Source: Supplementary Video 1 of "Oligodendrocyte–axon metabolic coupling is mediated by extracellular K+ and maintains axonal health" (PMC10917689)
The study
The authors keep adult mouse optic nerves alive in a perfusion chamber at 37 °C, stimulate the axons with suction electrodes, and use two-photon imaging of fluorescent sensors to ask whether oligodendrocytes, the myelin-forming cells, sense axonal firing and how they support axons metabolically.

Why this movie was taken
It is an example recording from the basic calcium experiment. In PLP-CreERT;RCL-GCaMP6s mice given tamoxifen at 6–8 weeks, mature oligodendrocytes express the cytosolic calcium sensor GCaMP6s (brighter when calcium rises). Single panel, shown in false colour, apparently from dark/blue (dim) to yellow/white (bright). The nerve receives electrical stimulation at 50 Hz for 30 s; a white square at top right marks that period. Images were acquired at 2.96 Hz and play back much faster (160 fps according to the caption). A clock is printed at top left in the first frame (-00:25, probably min:s before stimulation) but is absent from the last. Scale bar 10 µm.

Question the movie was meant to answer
Does calcium in mature oligodendrocytes change when the nerve is stimulated, and if so, in which direction, when, and in which cells?

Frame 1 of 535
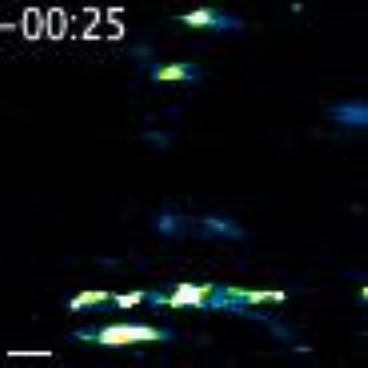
In the optic nerve, axons of retinal ganglion cells run in parallel bundles, and oligodendrocytes sit among them, each wrapping segments of many axons in myelin. The axons depend on these cells for insulation and probably for fuel such as lactate, so it matters whether oligodendrocytes can sense firing. Known candidate signals include potassium released by active axons, taken up partly through Kir4.1 channels, and glutamate acting on oligodendrocyte receptors. Either could change cytosolic calcium through entry, release from stores or extrusion. The 50 Hz train will test this by driving the axons while GCaMP6s reports calcium in the oligodendrocytes alone; axons and compact myelin stay dark.

The nerve is now at rest, 25 s before stimulation by the printed clock. Several oligodendrocytes already give strong GCaMP6s signal: compact, elongated profiles roughly 5–15 µm long, probably cell bodies, and an interrupted row about 50 µm long that probably represents several somata and processes aligned along the axons. Others are faint. A resting signal this strong leaves room to detect a fall as well as a rise. However, differences between cells could reflect sensor expression or focal depth as much as resting calcium, so each cell must be compared with its own baseline.

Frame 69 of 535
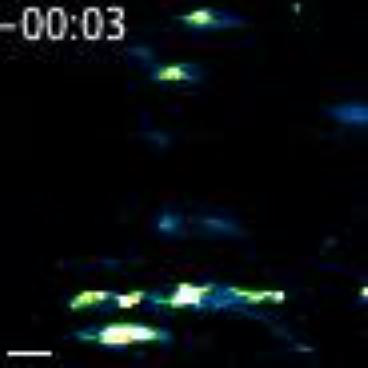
Most oligodendrocytes hold their calcium roughly steady through the last 22 s of rest, and no wave passes between neighbours. The large soma, the bright parts of the aligned row and the cell at the tissue's edge stay within about 10% of their mean GCaMP6s signal. The uppermost soma is an exception: it dims by about a fifth, mostly by -9 s, then levels off. The faint pair wanders by 20–30%, but not together, since the left-hand cell dips and recovers while the right-hand cell fades.

A steady level probably means that calcium leaking into the cytosol is balanced by pumps returning it to the endoplasmic reticulum or out of the cell. The bright and faint cells keep their ranking, so those differences belong to each cell or its sensor level. The recording appears to be a running average over about 7 s, which would flatten brief transients. With no stimulation marker yet, this baseline can reveal a change shared by many cells, but drift of 20–30% in one dim cell would mean little.

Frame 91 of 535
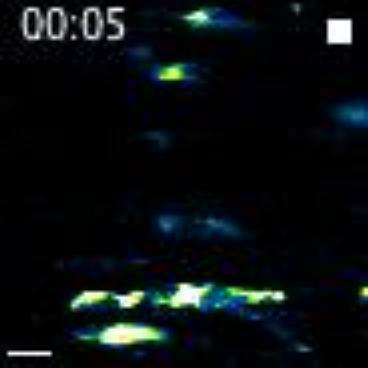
Calcium is already beginning to rise in several oligodendrocytes 5 s and about 250 pulses into the train, with the stimulation marker on since 00:00. The bright somata of the aligned row and the row's right end gain a little under a tenth in GCaMP6s signal, and the edge cell slightly more. The row's dimmer stretch, the right-hand cell of the faint pair and a slanting profile below the row gain about a fifth. The upper two somata, the left-hand cell of the pair and the large soma barely change. Each gain is small, but many separate cells share the direction.

Because the frames average about 7 s, the true onset could be earlier and sharper than it looks, so a prompt calcium entry is not excluded; a large one is unlikely, since the gain is still small. A slower signal is also possible: in other white matter, potassium from firing axons progressively depolarises oligodendrocytes during a train [PMC5903864]. This movie does not show potassium or confirm that the axons are firing.

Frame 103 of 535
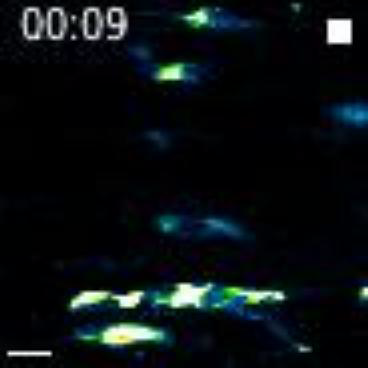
Calcium is climbing in nearly all the oligodendrocytes between 5 and 9 s of stimulation, so the small early rise is sustained. Both cells of the faint pair brighten, the left-hand one mostly at 6–8 s and the right-hand one steadily. The edge cell and the second soma from the top each gain close to a fifth in GCaMP6s signal, and the left end and dimmer stretch of the aligned row and the slanting profile also strengthen. The faint mid-field profile and the uppermost soma begin to rise. The large soma alone stays level, though its core is already near the top of the display range.

The rise builds over seconds in separated cells, with no visible wave between them. That suits a shared signal that accumulates, probably potassium from firing axons, which would depolarise the oligodendrocytes and favour calcium entry through voltage-gated channels or reversed sodium–calcium exchange. Slower receptor-driven store release could look similar, and this movie cannot separate these routes.

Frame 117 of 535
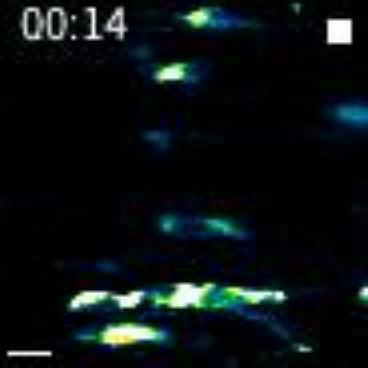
Calcium is still climbing in the oligodendrocytes 14 s and about 700 pulses into the train, and even the faint mid-field profile now responds clearly: its GCaMP6s signal is about 1.7 times its resting level. The right-hand cell of the faint pair brightens steadily to more than twice rest and now matches its left-hand neighbour, which has gained little more. A barely visible profile just above the aligned row, a dim soma or process, emerges over the same seconds. The edge cell, the upper two somata, the slanting profile and the dimmer stretch of the row also strengthen. The large soma alone does not change.

Calcium entry or release probably still outpaces pumping in most of these cells. The differing speeds, again with no visible wave, fit a signal building up around all of them, with each cell responding according to its local axon activity, potassium or clearance capacity. A small focus shift could alter individual outlines, but is less likely to brighten so many separate cells together.

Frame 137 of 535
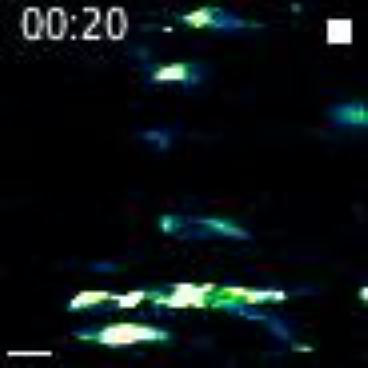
Oligodendrocyte calcium is still rising 20 s and about 1,000 pulses into the train, but the cells no longer climb together. The edge cell keeps gaining, the large soma finally brightens from about 17 s, and the left-hand cell of the faint pair climbs again to about 19 s, its outline narrowing. By contrast, the right-hand cell of the pair levels off from about 16 s, as do the second soma from the top, the row's dimmer stretch and the mid-field profile, which now holds about twice its resting GCaMP6s signal.

In the cells that plateau, pumps and exchangers have probably caught up with calcium entry or release, while the others still gain calcium faster than they clear it. That both occur under the same train suggests differences in local axon activity or calcium handling. A tiny spot that emerges below the uppermost soma over these seconds could be a structure moving into focus or slight swelling, so I would not read it as a separate calcium event.

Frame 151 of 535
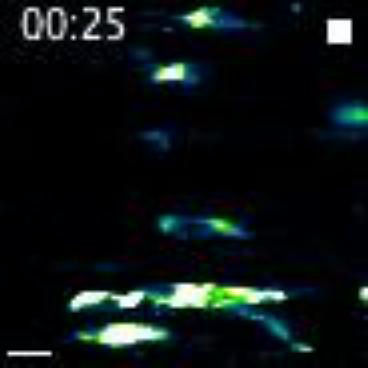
Oligodendrocyte calcium rises again in a subset of cells 25 s and about 1,250 pulses into the train. The right-hand cell of the faint pair and the dimmer stretch of the aligned row both climb again from about 22 s, so their plateaus were only pauses. The left-hand cell of the pair stays level, as do the second soma from the top and the mid-field profile, which keeps its roughly doubled signal. The large soma and the row's right end gain, and the edge cell rises slightly. The slanting profile below the row, probably a process, had brightened slowly since about 5 s; now its GCaMP6s signal nearly doubles, mostly after 22 s, with no visible wavefront moving along it.

Calcium entry or release probably exceeds clearance in these cells, and if that profile is a process, the response extends beyond the somata. Its late surge could be added calcium entry or store release there, though it could also be moving into focus. The dim profile above the row and the tiny spot below the uppermost soma fade, which suggests some tissue movement.

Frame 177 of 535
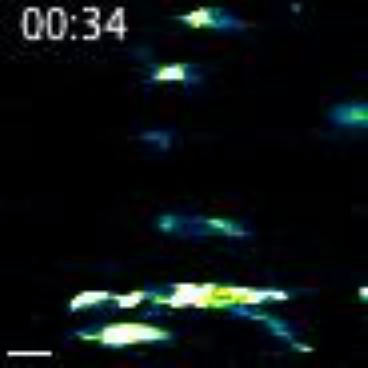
The axons' stimulation has ended, with the marker gone between 30 and 31 s, and oligodendrocyte calcium is starting to recover in some places. The slanting process peaks at about 29 s, near six times its resting display signal, then loses over a third by 34 s. Since the frames average about 7 s, its true peak may fall before the train ended. A peak near the end of the train makes a calcium response more likely than drift into focus. Both cells of the faint pair peak at about 29–30 s and clearly dim by 34 s, while the edge cell, the upper two somata and the mid-field profile stay high. The dimmer stretch of the aligned row peaks at about 31 s and has barely fallen.

Once firing stops, extracellular potassium is probably cleared and calcium entry or release wanes, letting pumps and exchangers lower cytosolic calcium. Sensor decay and frame averaging account for several seconds of lag, but the uneven recovery suggests clearance or residual calcium supply differs between cells. The large soma remains too near the display ceiling to judge.

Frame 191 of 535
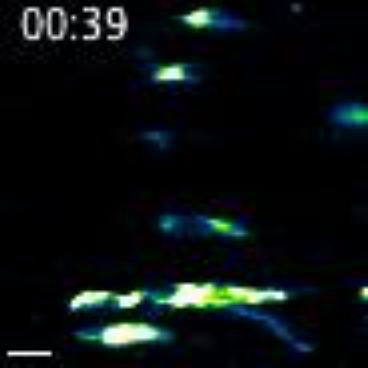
Calcium is now recovering in most of the oligodendrocytes, 4 to 9 s after the train ended, with one clear exception. The slanting process keeps losing GCaMP6s signal, most of it by about 37 s, and the dimmer stretch of the aligned row now fades gradually. The upper two somata, the left-hand cell of the faint pair and the large soma, mainly its tapered ends, each lose about a tenth. The mid-field profile loses more, and the edge cell begins a slow decline from about 36 s.

The right-hand cell of the pair does the opposite: its core brightens from about 36 s, so its earlier dimming was not the start of a steady recovery. Store release or residual entry in that cell could produce this, but a small focus shift is also possible. Elsewhere, extrusion and store uptake probably now exceed calcium supply. The process may clear calcium faster than the somata because it has more membrane per volume.

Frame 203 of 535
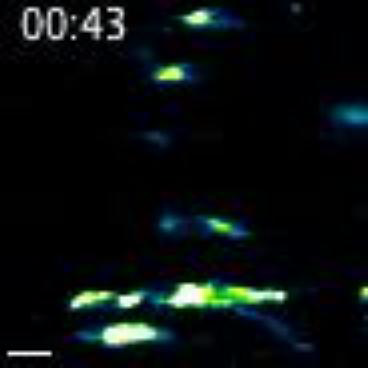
Calcium recovery speeds up in the cells that had lagged, 9 to 13 s after the train ended. The edge cell, which gained most late in the train and had lost only about a tenth since, now falls quickly. The second soma from the top and the mid-field profile fall too, as does the left end of the aligned row, which had held its signal until about 39 s. The row's dimmer stretch and the slanting process keep fading gradually, and the large soma's tapered ends dim a little more.

Sensor decay and averaging across frames can delay an apparent fall by several seconds, but hardly by ten, so calcium supply probably outlasted firing in the edge cell and the row's left end, perhaps while extracellular potassium and intracellular sodium returned to rest. Pumps and exchangers now seem to be winning. Separate cells dim with little change in outline, which argues against a simple focus shift. The right-hand cell of the faint pair holds most of its signal, so its late rise has stopped without clearly reversing.

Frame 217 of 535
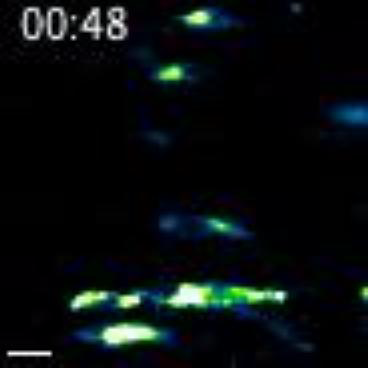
Calcium is now falling in nearly every oligodendrocyte that can be judged, 13 to 18 s after the train ended, including the last clear holdout. The right-hand cell of the faint pair keeps most of its GCaMP6s signal until about 46 s, then its core dims over the next 2 s. Its left-hand neighbour fades from about 44–45 s, and the edge cell keeps losing signal. The dimmer stretch of the aligned row declines gradually throughout, a small soma in the row loses some of its near-maximal signal by 48 s, and the slanting process weakens further. The large soma's core remains too bright to follow.

Pumps and exchangers now probably exceed calcium supply across the group. The holdout's late rise has reversed, so it was probably a delayed or prolonged response in that cell, though a small focus shift is not excluded. The decline is slow and scattered, with no visible wave, which fits each cell clearing its own load as the shared signal wanes. Whether calcium will stop at baseline or fall below it is still open.

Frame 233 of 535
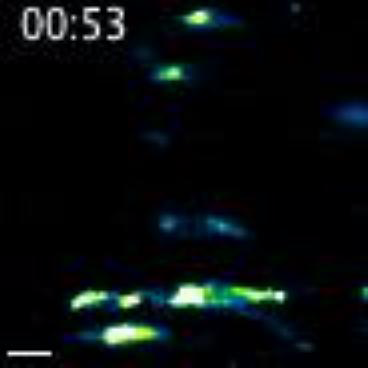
Calcium keeps falling in most of the oligodendrocytes, 18 to 23 s after the train ended, and several now drop below their own resting signal. The edge cell crosses its rest level at about 50 s, and by 53 s it, the second soma from the top, the large soma and the mid-field profile sit roughly 15–20% below rest. Both halves of the large soma lose GCaMP6s signal; its right half leaves the near-maximal display range first, at about 51–53 s, probably because it was dimmer to begin with. The right-hand cell of the faint pair dims steadily but is still well above rest, as is the row's dimmer stretch.

Pumps and exchangers probably still exceed calcium supply so long after firing stopped. A fall below rest would suggest that removal stays high or resting entry is reduced, though bleaching or focus drift could mimic it. The left-hand cell of the pair instead regains a little signal from about 50 s, either a small residual calcium supply or a slight focus shift. The slanting process fades more slowly as it nears its resting level.

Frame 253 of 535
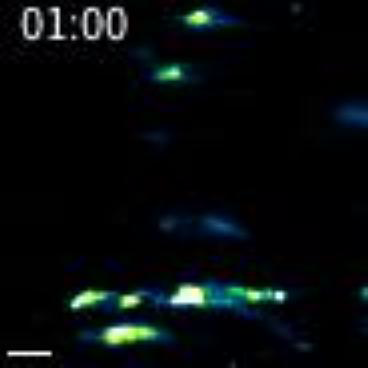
Oligodendrocyte calcium is still falling 23 to 30 s after the train ended. The left-hand cell of the faint pair loses the signal it had briefly regained, and roughly half its total, mostly at 55–58 s, which takes it well below rest. Its right-hand neighbour fades steadily with it but stays slightly above rest. The edge cell keeps falling, to about two-thirds of its resting signal, and the mid-field profile falls further still. The dimmer stretch of the aligned row fades from about 55 s, and the row's right end breaks into separate bright spots as its thinner parts drop out. The large soma's left half now leaves the near-maximal display range too, so its calcium is probably falling across the whole cell.

Extrusion and store uptake probably still exceed calcium supply. The upper two somata change little. Bleaching at a steady rate fits poorly, because most cells held their signal through 22 s of rest, but it cannot be excluded without an unstimulated recording, and slight defocus may soften the pair.

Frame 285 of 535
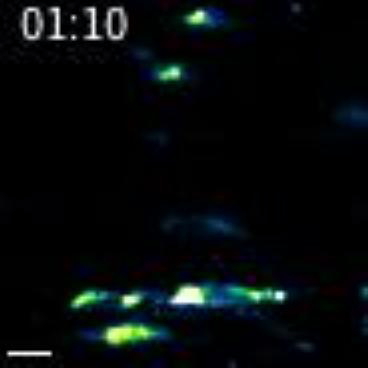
Calcium is still draining from most of the oligodendrocytes 30 to 40 s after the train ended, more slowly than before. The edge cell falls until about 68 s, to about half its resting GCaMP6s signal, and then levels off. Both cells of the faint pair fade, the right-hand one now slipping below rest, and the left end of the aligned row thins and loses about a quarter of its signal. The large soma dims slightly, and the row's brightest soma begins to lose its near-maximal core. The upper two somata both dip, the second soma recovering by about 70 s and the uppermost soma still low.

Extrusion and store uptake probably still slightly exceed calcium supply, well beyond the sensor's own decay. This tail has now outlasted the train itself, which could mean that ion gradients recover slowly, or that pumps remain activated after the load and carry calcium below rest. Slow bleaching or focus drift could add to the fading, especially in the faint cells.

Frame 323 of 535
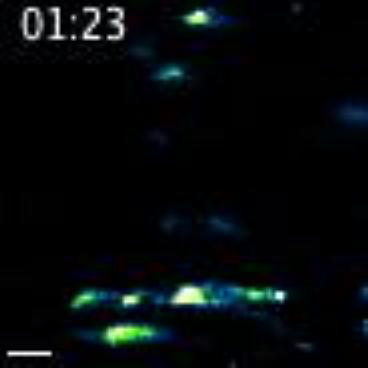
Calcium no longer moves in one direction across the oligodendrocytes 40 to 53 s after the train ended. The second soma from the top loses over a third of its GCaMP6s signal, mainly between about 74 and 80 s, then stays low. Over the same seconds the uppermost soma brightens briefly, peaking at about 78 s near its resting level before dimming again, and the dimmer stretch of the aligned row shows a smaller, earlier bump. The large soma, the row's left end and the bright spots toward its right end keep dimming, and the row's brightest soma slips below the display ceiling by 83 s. The right-hand cell of the faint pair fades by about a quarter, while its left-hand neighbour stays low and the edge cell gains slightly.

Extrusion and store uptake probably still have a small edge in most cells, while the brief gains could be spontaneous calcium events with no train to drive them. Opposite changes in the two upper somata argue against a uniform bleaching step, but focus could differ between them, and the second soma's outline narrows as it dims.

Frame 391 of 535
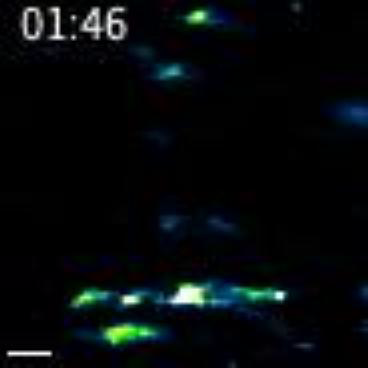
The calcium decline has largely stopped across the oligodendrocytes 53 to 76 s after the train ended, and a few cells now turn upward. The row's brightest soma reaches its lowest overall signal at about 90–96 s and then gains, its core filling back to the display ceiling. The edge cell rises by about half between 97 and 106 s, and the left-hand cell of the faint pair nearly doubles from its low at 101 s, though both gains are too recent to call sustained. The second soma from the top rises to a peak at about 100 s, then slips back. The uppermost soma instead fades by about a quarter until 98 s before levelling off, while the large soma and the row's right end change little.

Calcium supply and removal are probably near balance again. The gains could be recovery from an undershoot as pump activity relaxes, or spontaneous drift in each cell. Bleaching could not produce them, but slight focus movement could, especially as neighbours disagree.

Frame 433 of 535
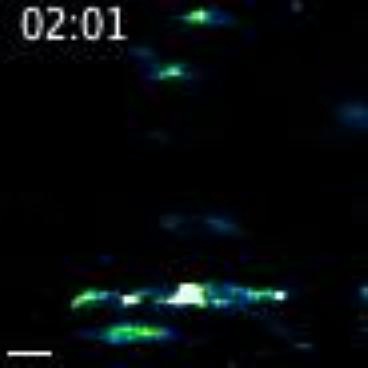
The oligodendrocytes no longer share a direction 76 to 91 s after the train ended: some lose calcium signal while others gain. The left-hand cell of the faint pair fades by about 111 s and stays low, and the edge cell dims from about 108 s, so the gains I noted in both were brief. The row's brightest soma fills out further at the display ceiling, and the second soma from the top brightens slightly, mainly at 108 to 112 s.

With no common driver left, each cell's calcium probably drifts around its own balance of supply and removal, which weakens the idea of a shared recovery from an undershoot. The large soma dims on its left from about 111 s while its right end extends and brightens. That lopsided change in outline suggests slight tissue or focus movement, perhaps with a calcium fall, so the small opposing changes elsewhere cannot be read confidently as calcium.

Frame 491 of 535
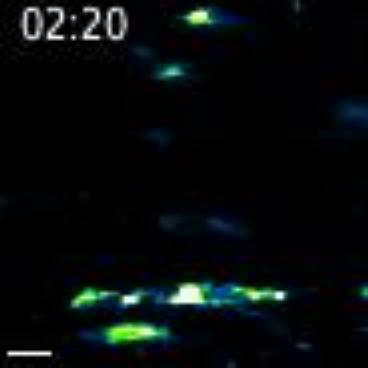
Calcium is recovering in several of the oligodendrocytes 91 to 110 s after the train ended, with no stimulus to drive it. The large soma leads, regaining GCaMP6s signal along most of its length from about 127 to 130 s. The uppermost soma follows from about 132 s, both ends of the aligned row strengthen by 140 s, and the faint mid-field profile slowly brightens from its low. The row's brightest soma does the opposite, losing about a tenth after about 129 s, and the second soma from the top gives up its small gain by about 128 s. The faint pair and the edge cell change little.

These sustained gains in separate cells partly restore the idea I had weakened, that calcium climbs back from an undershoot as pumps activated by the earlier load relax. Slow spontaneous drift in each cell is the main alternative. The large soma's brightening now spans its body, unlike its earlier lopsided change, which favours calcium, but focus movement could still contribute because other cells disagree.

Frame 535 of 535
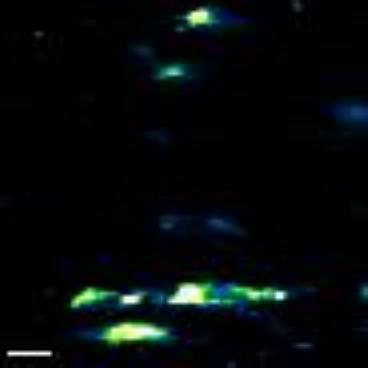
Calcium continues to climb back in several oligodendrocytes 110 to about 125 s after the train ended. The large soma brightens further along its body, mainly by 150 s, and holds the gain. The edge cell gains from about 143 s, the row's dimmer stretch strengthens, and the row's left end rises until about 147 s before slipping a little. The uppermost soma dips, then rises to about its resting level at the end. The faint pair gains slightly, the second soma stays low, and the mid-field profile loses the signal it had regained.

More cells now share the upward direction, which modestly favours recovery from an undershoot as pump activity relaxes, though spontaneous drift or slow focus movement could still contribute.

Overall, oligodendrocyte calcium rose slowly during firing in nearly every visible cell, outlasted the train, then fell over tens of seconds to below its resting signal in most. The wider study identifies potassium and Kir4.1 as central to sensing axonal firing; this movie fits an accumulating signal but cannot identify it. Without an unstimulated recording, bleaching and focus drift remain possible contributors to the low signal.

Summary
Oligodendrocytes in the optic nerve wrap axons in myelin and probably fuel them, so sensing axonal firing would let them match support to demand. At rest (-25 to 0 s), their cytosolic calcium, reported by GCaMP6s, stayed roughly steady in most cells, probably because leak and pumping balanced; the uppermost soma and the faint pair drifted by 20–30%. During the 50 Hz train (0–30 s) small gains appeared in several cells by 5 s, and calcium then climbed in nearly every visible soma and in a slanting profile that is probably a process, with no visible wave. This fits a signal that builds up around all the cells; the wider study points to potassium and Kir4.1, which this movie does not show. Most cells peaked between about 25 and 33 s. The probable process and the faint pair's left-hand cell recovered first, while the edge cell and the pair's right-hand cell lagged by 10 s or more. By 53 s several cells were below rest, and by 83 s most were. From about 127 s some partly recovered, while the second soma from the top, the mid-field profile and the pair's left-hand cell stayed low to the end, about 155 s.

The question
Yes: calcium rises during stimulation in nearly every visible cell, then the signal falls, in most cells to below its starting level. The movie answers this partly. Frames 1 and 69 show the resting state, frames 91–151 the slow rise, and frames 177–253 the staggered recovery. The rise is clearest in the edge cell, the faint pair, the aligned row's dimmer stretch, the probable process and the mid-field profile, which about doubles; the large soma responds only after about 17 s. Frame 323 shows the edge cell, second soma, faint pair, mid-field profile and large soma below frame 1. Display saturation hides changes in the brightest cells, the dark display floor may exaggerate them in the faintest, and averaging over about 7 s blurs onsets and peaks. One nerve, without an unstimulated control or blocked firing, cannot establish cause, exclude bleaching or focus drift, or give the fraction of responders.

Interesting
The signal drops below rest after the train. Pumps or sodium–calcium exchange may stay activated, or resting entry may fall if potassium undershoots. The study's companion recording of GCaMP6s in axons also falls below its starting signal after the same train and slowly climbs back, so the cause may be shared by both cell types, or may act on the sensor, for example acidification or bleaching. I am confident in the dimming, less so that it is calcium. A calcium-insensitive reference fluorophore, unstimulated recordings and pump or exchanger blockers would test it.

Neighbouring cells recover on different schedules: the right-hand cell of the faint pair brightens again from about 36 s and falls clearly only after about 43–46 s, while its left-hand neighbour fades from 30 s. This could mean local potassium clearance or store release differs between cells. My confidence is moderate for the staggering, low for the rebound. Repeated trains, volume imaging and store depletion would show whether each cell's timing is reproducible.

The probable process surges after about 22 s, peaks near 29 s and fades before most somata. A larger membrane area per volume could speed its extrusion. My confidence is low, with one thin profile that may move in focus. Membrane-targeted calcium sensors and three-dimensional tracing would test it.

